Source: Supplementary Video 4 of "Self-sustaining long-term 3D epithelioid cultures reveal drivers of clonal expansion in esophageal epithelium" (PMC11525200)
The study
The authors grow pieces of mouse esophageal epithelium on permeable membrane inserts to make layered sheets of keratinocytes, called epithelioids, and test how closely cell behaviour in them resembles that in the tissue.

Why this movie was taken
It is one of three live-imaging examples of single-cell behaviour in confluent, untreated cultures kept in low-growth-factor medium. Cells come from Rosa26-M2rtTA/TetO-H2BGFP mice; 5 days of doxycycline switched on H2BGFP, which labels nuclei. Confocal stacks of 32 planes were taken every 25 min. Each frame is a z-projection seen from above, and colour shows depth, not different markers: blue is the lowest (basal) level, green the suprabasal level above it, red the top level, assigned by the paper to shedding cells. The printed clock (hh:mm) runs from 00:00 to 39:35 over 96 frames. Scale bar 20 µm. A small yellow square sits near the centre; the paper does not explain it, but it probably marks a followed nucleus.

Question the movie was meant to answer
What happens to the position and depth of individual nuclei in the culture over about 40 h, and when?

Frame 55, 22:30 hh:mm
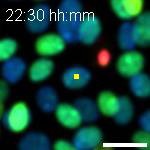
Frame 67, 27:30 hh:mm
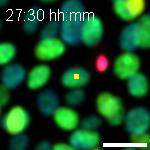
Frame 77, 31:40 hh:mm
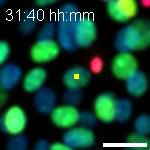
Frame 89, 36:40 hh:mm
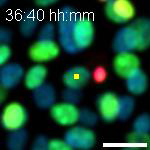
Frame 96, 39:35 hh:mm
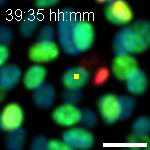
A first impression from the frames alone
Two divisions place a daughter directly beneath a cell that has just risen. Seen: the 27:05 division separates along a line pointing roughly at the marked nucleus. One daughter settles against or slightly under it, and the other ends tucked against the suprabasal oval. In the fourth division one daughter moves into the place the half-hidden basal nucleus is leaving. Both marked and half-hidden nuclei were already rising before these chromosomes separated. Known: in esophageal tissue, exit and division of neighbours are thought to be coordinated in space. Inference: a departing cell may open basal space that orients the neighbour's spindle or guides daughter placement, so the coupling would set division direction as well as timing. With two cases, and only crowded places available to land, chance is a real alternative.

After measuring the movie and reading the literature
Daughter cells landing near rising cells: probably chance
In a cultured sheet of mouse oesophagus cells, one newborn cell moved into a spot that a rising neighbour had just left, but only 4 of 9 divisions pointed towards any raised neighbour, about what random directions would give.

The question is whether basal cells in a stratified oesophageal culture aim their divisions at the place a rising neighbour is leaving. The decisive count does not support it: 4 of 9 divisions point within 20 degrees of any raised nucleus, with 3.6 expected from random axes. The tests that would show cause (membranes, spindle markers, ablation) cannot be run on this movie.

The two named divisions are real, and both nearby nuclei had been rising relative to a stable basal nucleus. The depth colour of the whole field jitters in step across three movies, so part of the apparent rise around the divisions is optical.

Measured, the two cases differ. The daughter near the marked nucleus settles beside it, about 8 um centre to centre, not beneath it, in a gap that was already dark at every time sampled before. Its axis is 16 degrees from the marked nucleus, but four raised nuclei surround that cell and a random axis would do as well 60% of the time. The fourth division is more striking. The half-hidden nucleus withdraws over frames 62-68, its place goes dark, and the daughter fills it at frame 69 with the axis almost on target. That is one of two cases, and its outer daughter is clipped by the frame edge.

Several results limit my reading. The test is small: it would usually catch aiming in three quarters of divisions (power 0.84) but only half the time if half were aimed. Axes were compared with raised nuclei, because active rising was tracked only in the main movie. Axes also lie farther than random from the single nearest raised nucleus (61 against 45 degrees, P 0.03), so they may avoid it rather than be random. Varying depth and distance cutoffs changed nothing (p 0.46-0.86).

A side result: all ten divisions seen by eye in three crops occur between 22:30 and 28:20 of a 40-hour recording. This hints at timing shared across the culture; the cause is unknown and the crops may not be independent.

The paper shows rising cells and mitoses as separate behaviours (Fig. 2i,j), and I found nothing relating them in space. Local coordination of exit and division is already proposed for this tissue (PMC7080751), and divisions aimed at sites of cell loss are reported in fly wing discs (PMC5193341). What remains is one seen example of a vacated site being refilled, best read as ordinary space filling. Imaging many divisions beside freshly vacated sites would settle it.

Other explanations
1. A departing neighbour orients the spindle or guides placement: about 15%. For: in 1 of 2 named cases F vacates before anaphase and the plate at frame 68 already faces the vacated spot. Against: 4 of 9 aligned with 3.6 expected; the marked-cell daughter enters a space M did not vacate.

2. Passive filling without a spindle cue, for the fourth division alone: about 60%. For: the order of events. Not separable from rival 1, or from the rounding mother pushing F aside, without membranes.

3. Long-axis division: not settled. Usable mother outlines exist for 3 of 5 tried: about 9-12 deg off (main, frame 61), 34-54 deg off (Video 3, growing smaller toward mitosis, by a check angles 9, 12 and 24 against 150), 21-59 deg off (Video 5). The other 2 masks merged with neighbours.

4. Display artefact: colour jitter exaggerates the rise near frames 65-67 but does not explain x-y motion. Projection cannot prove 'beneath'.

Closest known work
Nearest opened: PMC5193341. In Drosophila wing discs divisions near dying cells orient toward the dying region, and the authors discuss mechanical effects of local cell loss. Same: division aimed at a site of cell loss. Different: apoptosis, fly, many divisions. Left as new here: one uncontrolled example of a daughter entering a place vacated by a rising cell in oesophageal culture.

PMC7080751 (opened): mouse oesophagus and epidermis; fates are coordinated between neighbouring or sibling cells, citing Mesa 2018 for local coordination of stratification and division. Same tissue and coupling; no division direction in the passages read.

Mesa 2018 (PMC6214709): tried, not in the open collection; known here only by title and citation.

PMC5431842 (opened): embryonic mouse skin, planar division axis follows the long axis of neighbouring interphase cells. Neighbour shape, not departure.

PMC8163813 (opened): epidermal time-lapse with delamination; no orientation toward exits in the passages read.

PMC11165716 (abstract only): stress anisotropy orients division in fly embryo.

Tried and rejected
- First tracks used seeds about 10 px too low and drifted; redone in a check, only those used.
- Mother long-axis masks merged in 2 of 5 cases; long-axis rule not claimed.
- Automatic mitosis detector found both Video 3 divisions, most of those in Video 5 but only one of four in the main movie, with false hits. Timing therefore rests on viewing all 288 frames by eye.
- Uniform-time P for the clustering of divisions is not used as a formal result: spatial independence of the three crops is unknown.
- Landing-site luminance was tried as a general test of 'vacated site' but fails for most divisions, because the mother's own nucleus covers the site beforehand.
- Duplicated or spliced frames: none indicated (smallest mean frame difference 5.7).
- Striped nuclei in Video 5, frames 1-10, judged overlapping interphase nuclei.

